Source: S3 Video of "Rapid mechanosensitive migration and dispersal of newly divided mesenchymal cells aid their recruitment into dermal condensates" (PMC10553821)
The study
The authors film mesenchymal cells of the developing dermis in cultured mouse and chicken embryonic skin, track them through the cell cycle, and examine how they divide, move and enter dermal condensates.

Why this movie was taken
It is an example of dividing cells followed in a cultured skin explant from an E13.5 TCF/Lef::H2B-GFP mouse. H2B-GFP labels mesenchymal cell nuclei. Confocal time-lapse, with colour showing depth rather than different markers: red = plane closest to the epithelium, green = middle, grey = furthest. Magenta and cyan dots mark chosen dividing cells; circles mark the point at which they divide. Single panel, frames 10 min apart; printed clock (h:min:s) from 00:00:00 to 07:20:00. The sequence appears to play twice, with tracks drawn the second time. The caption says blue tracks are dividing cells and green are non-dividing, but the last frame's branched green tracks suggest the reverse, so track colours are uncertain. Scale bar 50 µm.

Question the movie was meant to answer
How do the marked cells and their daughters move before and after division, and how does this compare with cells not seen to divide?

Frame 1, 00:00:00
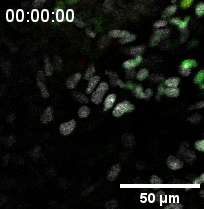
This is embryonic dermis: loosely packed mesenchymal fibroblasts crawling through extracellular matrix beneath the epithelium. In mouse skin, Wnt signalling stabilises β-catenin, which acts with TCF/Lef factors on target genes. Here the same input drives H2B-GFP, which is built into chromatin and so outlines nuclei and, later, condensing chromosomes. Because H2B-GFP is stable, its brightness reflects accumulated Wnt response as well as imaging depth. From other work, at about this stage epithelial placodes begin to form and fibroblasts migrate into dermal condensates beneath them; FGF20 from the epithelium makes these cells more motile, and condensate cells largely leave the cell cycle [PMC6107334]. The experiment asks how proliferation and motility fit together: do cells move differently before and after dividing, and differently from neighbours not seen to divide?

At the start, the cells look mostly in interphase, with smooth, oval to rod-shaped nuclei up to roughly 14 µm long and no obvious metaphase plate. Elongated nuclei lying side by side in a loose arc suggest locally shared cell orientation, though no motion can be judged yet. Most labelled nuclei sit in the middle and deep planes, more crowded on one side of the field, without a clear condensate. Two abutting nuclei of similar size could be recent sisters, but neighbours touching by chance would look the same.

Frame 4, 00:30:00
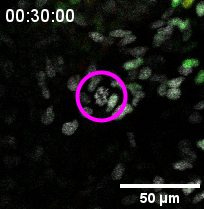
One mesenchymal cell enters mitosis. Its nucleus, among the largest in the aligned row, was smooth at first and probably in late G2 with replicated DNA. By 20 minutes its H2B-GFP signal has broken into clumps separated by dark gaps, and by 30 minutes the nucleus is shorter, rounder and ragged-edged, as expected in late prophase or prometaphase. CDK1–cyclin B and condensins are probably compacting the chromosomes; nuclear envelope breakdown may have begun, but the envelope is unlabelled. The circle marks this cell as dividing, yet no metaphase plate or separated daughter chromosomes are visible.

The condensing nucleus shifts only about 2 µm, little more than nearby nuclei, so this interval does not show whether mitotic entry slows migration. Its immediate neighbours keep smooth chromatin and their alignment, so entry is not synchronised among them. Elsewhere, one interphase nucleus stretches and advances about 5 µm, probably as its cell crawls through matrix.

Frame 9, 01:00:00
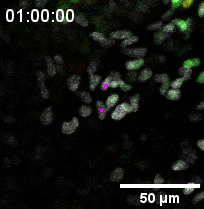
The marked cell completes chromosome segregation and its daughters begin returning to interphase. By 00:40 its ragged chromatin has become two compact, bright bars about 14 µm apart, lying across the division axis, as expected in late anaphase or telophase. Metaphase and anaphase onset therefore fell within one 10-minute gap, which suggests the cell was already well into prometaphase at 00:30. Separase cleavage of cohesin, followed by spindle pulling and elongation, would explain so fast a separation.

By 00:50 the H2B-GFP in both daughters is dimmer and spread over larger nuclei, so chromatin is decondensing, probably as nuclear envelopes re-form. Each bar also becomes an elongated nucleus pointing more nearly along the division axis, by turning, reshaping or both. Separation then rises only to about 16 µm, so most of it came from mitosis itself, and sustained migration apart is not yet evident. Cytokinesis is probably under way or finished, but membranes are unlabelled. Nearby interphase nuclei shift only slightly.

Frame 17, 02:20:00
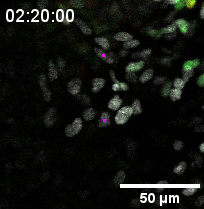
The two marked daughters now migrate apart as interphase cells, well after the spindle finished its work. Their nuclear separation rises from about 16 to 41 µm, roughly along the division axis, but unequally. One daughter covers some 19 µm, most of it in a burst between 01:10 and 01:30, then slows; its sister creeps about 7 µm the other way. Neighbours mostly shift only 2–3 µm, often together, so tissue drift explains little. Restored adhesion and actomyosin traction probably drive this, with mutual repulsion or open matrix setting direction; none is labelled. The burst starts among overlapping nuclei, so its speed depends on correct tracking.

As it slows, the faster daughter's nucleus goes from broad to triangular, then to an oblique rod roughly parallel to one adjoining nucleus. Its sister remains oval, with no renewed condensation in either, so this motility fits early G1.

Meanwhile an unmarked, deep cell probably divides not far from the faster daughter. Its large, smooth nucleus turns into a brighter, ragged band at 01:50, then two equal, parallel bars about 7.5 µm apart at 02:00, as in anaphase, and two dimmer bodies about 15 µm apart at 02:10. Division is therefore not confined to the marked cells.

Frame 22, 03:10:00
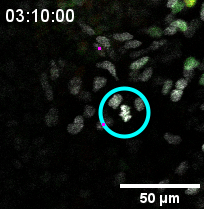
The second marked cell enters mitosis while the first cell's daughters are in interphase, so divisions here look asynchronous. Its nucleus, one of the largest in the group and probably in G2, stays smooth through 02:50. By 03:00 its chromatin has condensed into bright, ragged clumps, and by 03:10 these form a knobbly band about 10 µm long, consistent with late prometaphase or an edge-on metaphase plate. Compaction explains the brightening without new reporter expression. The chromatin reorients but its centre moves only about 2 µm, and the adjoining nuclei keep smooth chromatin; cell rounding may widen the gap around it.

By contrast, an unmarked neighbour appears to push its nucleus through a constriction: the bulk shifts from one lobe through a narrow neck to the other, advancing roughly 13 µm and leaving a tapered tail. Actomyosin probably drives this squeezing through matrix or between cells.

The first daughters' markers drift from about 41 to 48 µm apart, more slowly than in the burst, though dim, overlapping nuclei make tracking uncertain.

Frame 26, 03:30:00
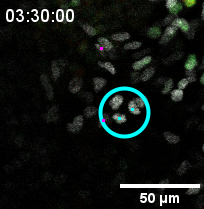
The second marked cell completes chromosome segregation between 03:10 and 03:20, and by 03:30 its daughters are returning toward interphase. The chromatin band at 03:10 was therefore probably an edge-on metaphase plate, now split into two compact bars about 13 µm apart, roughly equidistant from its former position. That symmetry fits spindle-driven anaphase rather than migration. The division axis lies about 15° from the plate's normal and the bars are turned about 20° relative to the plate, so the spindle probably rotated slightly late on.

By 03:30 the daughter nuclei are broader and dimmer as chromatin decondenses, probably inside re-forming envelopes; one now abuts a neighbouring interphase nucleus. Their separation is about 11 µm, no greater than at anaphase, so, as in the first division, sustained migration has not yet begun. Cytokinesis is unlabelled.

The neighbour that squeezed forward draws in its tapered tail while its bulk barely moves, consistent with elastic recoil once the constriction is relieved. The first daughters' separation falls slightly, from about 48 to 45 µm, so their dispersal has paused.

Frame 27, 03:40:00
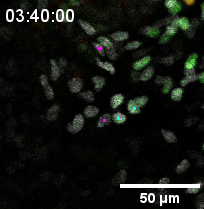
The second pair of daughters continues to rebuild interphase nuclei without yet migrating apart. At 03:30 their chromatin was still lobed and ragged; now the one nearer the first cell's daughter is a smooth-edged oval about 8 µm across, and its sister has also filled out. This fits chromatin decondensing and nuclear import swelling the new nuclei, probably inside sealed envelopes, which are unlabelled. Their centres stay about 12 µm apart, as in the first division's early pause.

One first daughter, almost invisible at 03:30, is now clearly an elongated interphase nucleus beside the new pair. The first sisters remain about 45 µm apart, so their dispersal is still paused.

Nuclei brighten together across the field, better explained by a focus or depth shift than by a sudden Wnt response. The squeezed neighbour's tail is visible again, so its apparent recoil at 03:30 may have been partly signal loss.

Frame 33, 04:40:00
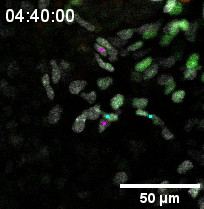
The second pair of daughters ends its pause and migrates apart. Their nuclei stay about 12 µm apart until 04:20, then separate to roughly 19 µm at 04:30 and 27 µm at 04:40. This pair waited about an hour after anaphase, against roughly 30 minutes for the first, so the delay is not fixed. Both sisters set off within the same 20 minutes in roughly opposite directions, but the line joining them turns nearly 30° from the division axis, which argues for active crawling rather than leftover spindle force.

Both nuclei deform strongly. One puts out a small bud at 04:20 and becomes a dumbbell about 17 µm long, its narrow neck leading to a dimmer front lobe at much the same depth; a separate, deeper nucleus with a drawn-out tail lies just beyond that lobe. Its sister also thins at mid-length, with a second lobe about 10 µm ahead that overlaps deep neighbours. Probably actomyosin pulls or squeezes these nuclei through narrow gaps in matrix or between cells, with the cell front already ahead.

The first daughters remain about 46 µm apart and most neighbours shift little, so tissue drift cannot explain this dispersal.

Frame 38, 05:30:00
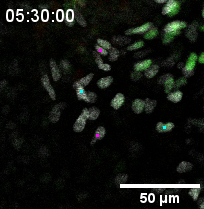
The second pair of daughters completes its dispersal burst and both cells slow sharply, as in the first pair. Their separation grows from about 27 to 57 µm, but the sisters stop at different times: one pulls its dumbbell nucleus through the neck, moves about 11 µm and halts by 05:00, while the other covers roughly 22 µm, passes over or under a deep nucleus, and slows after 05:10 among two or three others. Both nuclei become more compact, as expected once traction and confinement ease; crowding may have stopped the longer traveller, though overlap blurs its outline.

A deep neighbour, not seen to divide, apparently slips past the halted daughter the opposite way. Its nucleus stretches thin, then rounds up some 20 µm away, so fast squeezing is not unique to new daughters.

One first daughter also resumes crawling, about 9 µm away from its nearly stationary sister, its nucleus tapering forward. G1 motility therefore seems intermittent.

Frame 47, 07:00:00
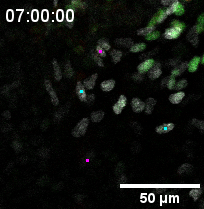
The two sister pairs now behave differently: one first daughter makes a second long excursion, while the second pair stays put. The crawling daughter covers about 14 µm between 05:30 and 06:00, its nucleus drawn into a thin rod by 05:40, then adds only a few microns by 07:00. Its sister barely moves, so they end about 68 µm apart. Probably actomyosin again pulls the nucleus through a narrow passage. Its H2B-GFP is almost lost from 06:00, most likely because the cell has moved deeper, so its later shape and position are uncertain.

The second daughters remain about 57 µm apart, yet their nuclei lengthen and reshape, so forces still act on them without net travel.

Cells not seen to divide are active too: after 06:40 a mid-plane nucleus narrows at a waist, and another nucleus, or two sliding apart, stretches across depths. No new mitosis is evident, and both pairs show the same pattern: pause, burst and slowing, with one daughter bursting again.

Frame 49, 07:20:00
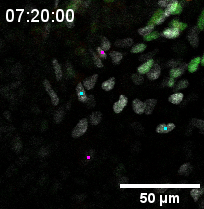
Both daughter pairs stay nearly in place, while a mid-plane neighbour not seen to divide carries on squeezing its nucleus through a constriction. At 07:00 about half of its H2B-GFP lies on each side of the waist noted earlier. By 07:10 almost two-thirds is in the leading lobe, centred 6–7 µm ahead of the trailing one, and that share holds at 07:20, so the transfer has slowed with a sizeable rear lobe still behind. Actomyosin probably pulls or pushes chromatin through the gap in matrix or between cells, though two nuclei overlapping in depth could look similar.

The first daughters' separation changes only from about 68 to 66 µm, and the second pair's holds at 57 µm, so neither disperses further. One second daughter's nucleus becomes indented at mid-length and a nearby unmarked nucleus pivots in place, so forces still deform and turn nuclei without carrying them far. Chromatin shows no new mitotic condensation. Bursts and squeezing thus occur in both groups; comparing their overall motility needs whole tracks.

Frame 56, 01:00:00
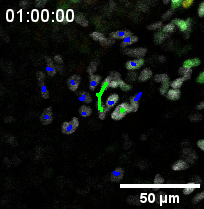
The same explant is replayed with tracks, and its first hour shows that spindle-driven segregation carries the new daughters farther than most neighbouring cells travel by crawling. The mother's track stays confined to about a cell radius through 00:30, then forks by 00:40. Its arms, roughly 7 and 9 µm, arise in one 10-minute step and grow only slightly by 01:00. Such near-symmetry fits anaphase, so this early displacement should not be counted as migration.

This fork settles the track colours: the branched set marks dividing cells, opposite to the caption. The cell that divides at about 03:20 carries the same label, and its large, smooth, probably G2 nucleus has barely moved. The comparison cells also mostly shift only a few microns, though one beside it advances about 6 µm. Dividing and comparison cells are therefore similarly quiet before mitosis here, although cells not seen to divide could still be cycling.

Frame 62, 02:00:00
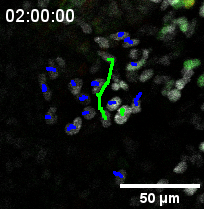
One newborn daughter makes its first burst of migration while most comparison cells stay local, so its travel now goes well beyond what the spindle provided. Its track barely lengthens by 01:10, advances about 13 µm by 01:30, then nearly stops before a sideways turn of 3–4 µm at 02:00. Its nucleus broadens into a triangle and then tilts, so that last step may partly reflect reshaping, perhaps as protrusions pull in a new direction. The sister creeps about 7 µm the other way.

Comparison cells mostly shift 2–4 µm, several in the same direction, so part of their track length is probably shared tissue drift. The presumed G2 cell also moves only about 2 µm, more than an hour before dividing: here the contrast is after division, not before it.

A deep, untracked cell probably divides as well. Its smooth nucleus brightens and becomes ragged by 01:50, then at 02:00 shows two equally bright, parallel bars about 7.5 µm apart, the pattern expected in anaphase. Overlapping nuclei remain possible at this depth. Because neither this cell nor its daughters are tracked, the branched tracks do not include every division in the field.

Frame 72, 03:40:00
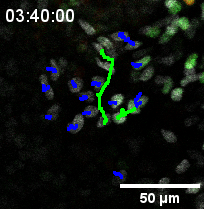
The second tracked cell repeats the first cell's sequence: it stays nearly still before mitosis, then its spindle throws the daughters apart. Its track remains a knot about 3 µm across through 03:10, when the chromatin is condensed, then forks by 03:20 with arms of roughly 5 and 9 µm. The tips are still only about 12 µm apart at 03:40, so this is anaphase displacement and not yet migration. Meanwhile one first daughter adds a slow 7 µm and its sister about 3 µm, while most comparison tracks lengthen by 1–3 µm.

The deep, untracked cell behaves as a dividing cell should: its two chromatin bars reach about 15 µm apart at 02:10, much as in the marked divisions, and become dimmer, broader bodies. One then fades among deep nuclei near a first daughter, while the other elongates; overlap makes both hard to follow.

A different untracked neighbour, with a waisted nucleus at 02:00, passes most of it through a narrow neck by 02:50–03:10 and by 03:40 lies roughly 13 µm away, beside the path a first daughter took, perhaps along a shared gap in matrix. This fast cell is not in the comparison set, so the quiet tracks may understate how far undivided cells travel.

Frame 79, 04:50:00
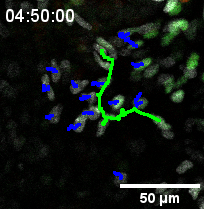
The second pair of daughters now adds its own crawling to the spindle's displacement and moves well beyond most comparison cells. Both track arms stay unchanged through 04:10. By 04:50 one sister has advanced about 17 µm, half of it in the last 10 minutes, and the other's nucleus about 10 µm the opposite way, rather ahead of its drawn track. Their separation grows from about 12 to 37 µm, unequally but less so than in the first pair. Actomyosin probably drags each nucleus along, since both thin as they go; in the slower sister the front lobe is now the brighter one, so its bulk has begun to pass the neck. The dim, deeper body ahead of the longer traveller lies where a deep nucleus already sat at 03:40, so it is probably that neighbour and should not be counted in the daughter's length.

Adjoining comparison cells stay behind, shifting mostly 1–3 µm and often in a shared direction. The slower sister reaches the path of a first daughter, which has lengthened but moved only a few microns. Cells of different parentage thus come close, although contact cannot be judged from nuclei.

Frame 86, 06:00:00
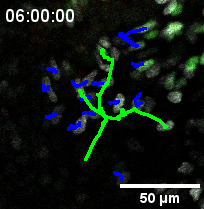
Both dividing lineages add long excursions, but their daughters take turns moving. The second pair's slower sister bursts about 15 µm by 05:10, then tapers off after roughly 20 µm, while the early leader adds only about 5 µm and rounds up. The inequality at 04:50 was therefore mostly one of timing. One first daughter accelerates from about 2 µm to 6–8 µm per 10 minutes, its nucleus stretched and fading, which fits actomyosin traction through a narrow path, probably deeper. Its sister stays put, so their separation grows from about 46 to 66 µm.

Most comparison cells still shift only 1–3 µm, but two break the pattern. One advances about 11 µm at a fairly steady 1–2 µm per 10 minutes, as its stretched nucleus gathers at the leading end. Another shifts about 7 µm as a second daughter arrives beside it, perhaps displaced by it, though their overlap could confuse identities. Fast bursts are therefore more frequent among these daughters, while this comparison cell shows that long travel can also come from slow, persistent crawling.

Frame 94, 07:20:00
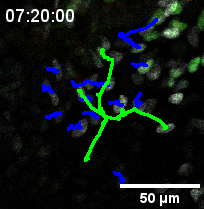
Both daughter pairs end as settled interphase cells while a comparison cell makes the longest move. Each daughter shifts only about 1–2 µm net and separations hold near 66–69 and 57–58 µm, so their dispersal came in bursts rather than as lasting high speed. One comparison cell adds about 9 µm, around half of it between 06:50 and 07:10, as its nucleus stretches toward bright neighbours. This fits actomyosin-driven crawling, though a dim trailing body could be a lobe or a deeper nucleus. Most other comparison cells shift 1–3 µm, many in the same direction, probably partly as tissue drift.

Over the whole movie, the daughters end roughly 28–40 µm from their mothers' division sites, against about 7–12 µm net for most comparison cells and 25 µm for the fastest. The spindle supplied only about 5–9 µm per daughter, so later migration explains most of the difference. The movie therefore supports greater motility after division, but it follows only two hand-picked lineages, leaves out a third probable division and some fast undivided cells, and cannot show that division causes the motility.

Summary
Dermal fibroblasts live loosely in matrix beneath the epithelium; stable TCF/Lef::H2B-GFP marks their chromatin and past Wnt response. Two marked cells stayed within a few microns before division. One condensed its chromatin by 00:20–00:30 and separated it by 00:40; the other formed a probable metaphase plate at 03:10 and split by 03:20. A third, unmarked deep cell probably divided at about 02:00. The spindle placed each marked pair of daughter nuclei about 12–14 µm apart, and chromatin decondensed within 10–20 minutes. After pauses of about 30 minutes and one hour, the daughters dispersed in unequal bursts, at 01:10–01:30 and 04:20–05:30, their nuclei often deformed. One first daughter burst again at about 05:30–06:00. By 07:20 all four were nearly still, with sisters about 66 and 57 µm apart. Actomyosin traction probably drove this crawling, but it was unlabelled. Most comparison cells shifted little, partly with apparent tissue drift, though a few neighbours also travelled far, by squeezing or by steady crawling.

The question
Partly answered. The marked cells barely move before mitosis, like most comparison cells; their daughters first separate by anaphase, pause, then migrate apart intermittently. The replay at 02:00 shows a first daughter's burst beside the still-undivided second cell, and 07:20 shows the overall contrast: daughters end about 28–40 µm from their division sites, against 7–12 µm net for most comparison cells and about 25 µm for the fastest. The spindle's 5–9 µm per daughter cannot explain this. However, there are only two chosen lineages, a third probable division and some fast undivided cells were not tracked, comparison cells may be cycling, and one daughter is very dim from about 06:00. Greater motility after division is supported; causation is not shown.

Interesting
First, both sister pairs pause after chromatin decondenses, for different times. Cytokinesis, renewed adhesion or a G1 signal could set this delay. In another explant from the same study (S1), one pair moved apart within about half an hour, while another stayed within about 20 µm for roughly two hours before its main burst, so the delay varies widely. Many divisions imaged with membrane, midbody and FUCCI reporters would show what ends it.

Second, sisters leave in roughly opposite directions, but only the first pair keeps to its division axis, ending within about 10° of it; the line joining the second pair ends about 50° away. Spindle orientation might bias dispersal at first, with matrix, neighbours or processes kept from the mother setting later direction. I am fairly confident of the angles, but not of the cause. Comparing division axes, collagen alignment and later paths, then perturbing spindle orientation or matrix, could separate these.

Third, nuclei in both groups become waisted or dumbbell-shaped while advancing, and an unmarked neighbour ends near a daughter's earlier route. Cells may squeeze through gaps, perhaps reusing them. Deformation is fairly convincing; shared gaps are a guess because nuclei overlap in depth. Membrane and matrix imaging with finer depth sampling, plus local myosin inhibition or lamin A/C changes, would test this.

